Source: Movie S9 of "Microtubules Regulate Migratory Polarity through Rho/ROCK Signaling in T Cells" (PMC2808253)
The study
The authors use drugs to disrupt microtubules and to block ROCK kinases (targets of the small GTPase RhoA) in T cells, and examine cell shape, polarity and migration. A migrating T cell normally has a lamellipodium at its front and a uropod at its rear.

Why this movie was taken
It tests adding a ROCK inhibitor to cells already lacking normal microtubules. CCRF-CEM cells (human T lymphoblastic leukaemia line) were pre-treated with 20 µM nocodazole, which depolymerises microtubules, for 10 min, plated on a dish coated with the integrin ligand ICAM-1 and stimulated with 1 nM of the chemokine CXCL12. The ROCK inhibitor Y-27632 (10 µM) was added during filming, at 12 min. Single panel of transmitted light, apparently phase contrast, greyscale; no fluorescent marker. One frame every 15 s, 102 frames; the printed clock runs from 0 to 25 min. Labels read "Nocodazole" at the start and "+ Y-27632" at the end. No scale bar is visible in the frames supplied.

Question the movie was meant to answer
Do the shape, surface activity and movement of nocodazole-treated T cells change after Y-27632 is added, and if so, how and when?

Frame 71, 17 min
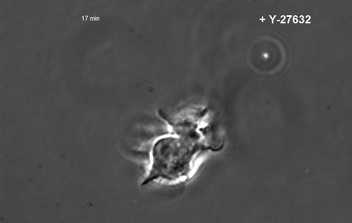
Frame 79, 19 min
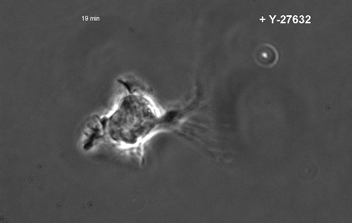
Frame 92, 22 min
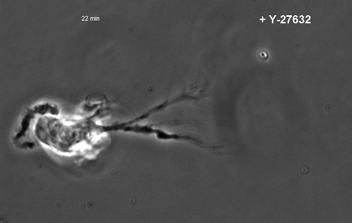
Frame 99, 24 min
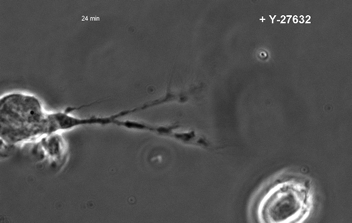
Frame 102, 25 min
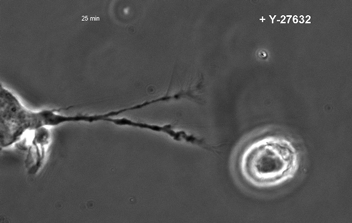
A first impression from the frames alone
The front may alternate between spread sheet and compact knot about every 75–90 s while the body keeps advancing. Seen: the leading protrusion is compact and dense at frame 79, an open sheet at 81, a dark knot at 84, a wide ruffled cap at 87, a compact lump at 90, a crescent at 92 and separate lumps at 93. Compact states fall 5–6 frames apart, as do spread states, which is roughly 75–90 s at 15 s per frame. The notes describe single collapses and rebuildings but not a possible rhythm. Body advance does not visibly reverse when the front collapses, so translocation seems not to need a continuously spread lamellipodium. Known: actin-driven fronts in other cells can cycle or carry waves. Inference: Rac/Arp2/3 protrusion may be excitable and keep re-firing at one site when ROCK is inhibited, with cortical memory rather than a stable sheet holding polarity. Only about three cycles are covered, and the sheets sample about every third frame, so aliasing or focus change could create the rhythm.

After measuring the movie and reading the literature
T-cell front ruffles constantly; regular beat unproven
In one nocodazole-treated T cell given a ROCK inhibitor, the body crept steadily forward while its front kept folding and reshaping; knots and thin sheet often coexisted, and a regular 75–90 second beat was hinted at but not established.

Missing tests first. A rhythm needs many cycles, several cells and sampling faster than the ruffles; this movie has one cell, 15 usable frames at 15 s and at most three cycles. A mechanism needs an actin or Rac marker; there is none. A drug effect needs the same front measured before the drug; I have only whole-cell edges for that.

In 1 of 1 late front, shape changed in every interval and the body tip, read by hand, advanced in 14 of 14 steps. That stands.

The switch between open sheet and compact knot is not supported as described. In 2 of the 4 'compact' frames (84 and 90) a thin sheet lies beside the dark fold; in the other two I cannot separate one. Front area overlaps between the labels (1291–1382 px spread, 1202–1435 px compact). So the movie does not show that the cell travels without a spread lamellipodium.

The beat is hinted at but unproven. Front length peaks at frames 82, 87 and 92. With that band fixed, chance gives this in 2–4% of trials; with any period allowed, 11–24%. The leading edge measured without hand reading gives band p 0.03–0.10 after quadratic detrending, but below 0.01 after cubic detrending, which counts against my reading, and I lowered my confidence accordingly. Against a beat, dark-ruffle area and shape show no period, and a count of grey sheet pixels peaks with a longer spacing. A noisy synthetic rhythm was missed by the same test, so it cannot be excluded. Focus does not track front size. Faster ruffling could be aliased: microglial edge ruffles repeat about every 6 s.

Elsewhere, a ruffling front appears in one cell in each of three movies: Y-27632 alone, Movie S8 after the drug and an untreated cell. The combination is therefore not needed for ruffling as such. Y-27632 alone shows no clear period, but at about 30 s per frame that is weak.

The source paper already reports restored lamellipodial ruffling and continued forward movement from an attached tail in this very cell. Figures 1, 6, 8, 10 and S1 show no period. A published Rac/Rho model has oscillating fronts but predicts several after ROCK inhibition.

I read this as irregular ruffling of one re-extending front (about 65%). Excitable Rac and cortical memory are untested. LifeAct imaging at 1–2 s for ten minutes in many cells would decide.

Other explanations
1) Noisy quasi-periodic extension of the leading edge, about 80 s (about 22%). For: checks as above. Against: three cycles, one cell, period taken from the same frames, dependent on detrending, absent from dark-ruffle measures, and the grey-sheet count has another spacing. 
2) Aliasing of faster ruffling by 15 s sampling (about 10%). For: the S4 front changes within tens of seconds; microglial edge ruffles have a period near 6 s. Against: no fast record exists for this drug pair; not testable here. 
3) Focus change (about 3% for frames 79–93): no correlation with front size. 
4) Polarity kept by the anchored tail or cortical memory: compatible with the tail seen throughout but untested and not exclusive. Translocation without a spread lamellipodium is not shown.

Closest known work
PMC2808253 (source, passages and figures opened) is nearest: the same cell, restored ruffling and persistent advance; only a rhythm would be additional, and that is not established. 
PMC6705860 (passages opened): microglia with edge ruffles of about 6 s and dorsal actin waves of about 2 min; same kind of front cycling, different cell, no such drug pair. 
PMC7380942 (passages opened): Rac1/RhoA oscillations driving protrusion and retraction; its model predicts several competing oscillating centres after Y-27632; here one front dominates late in one cell. 
PMC4029798 (passages opened): photoactivated Rac1 gives lamellipodial extension followed by peripheral ruffling in PC-3 cells. 
PMC9033267 and PMC8266394 (search openings only, not opened): fluctuating HL-60 leading edge; control of lamellipodia dynamics in epithelial cells. 
I found no T-cell report of this period in 7 searches.

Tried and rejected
Whole-cell contour by deviation from background merged tail and halo, unusable for front area. Whole-cell bounding edges: band power in 79–93 exceeded every pre-drug 15-frame window for left (3.85 v 3.33), bottom (3.58 v 3.49) and right (2.89 v 2.64), which goes against my reading, but not for area (5.23 v 5.69) or top (2.74 v 3.12); none of the three edges exceeds the white-noise 95% level of 3.85, windows overlap and the cell turns, so I do not count it as a drug effect. AR1-null tests: front length 79–93 p 0.018–0.040, front area 0.06–0.118, lead step 0.086–0.097; frames 76–93 gave lower p at low thresholds (length 0.007, area 0.013), but 76–78 are blurred. S12 repeat: no clear autocorrelation peak, small lead-step value 0.25 at lag 5.

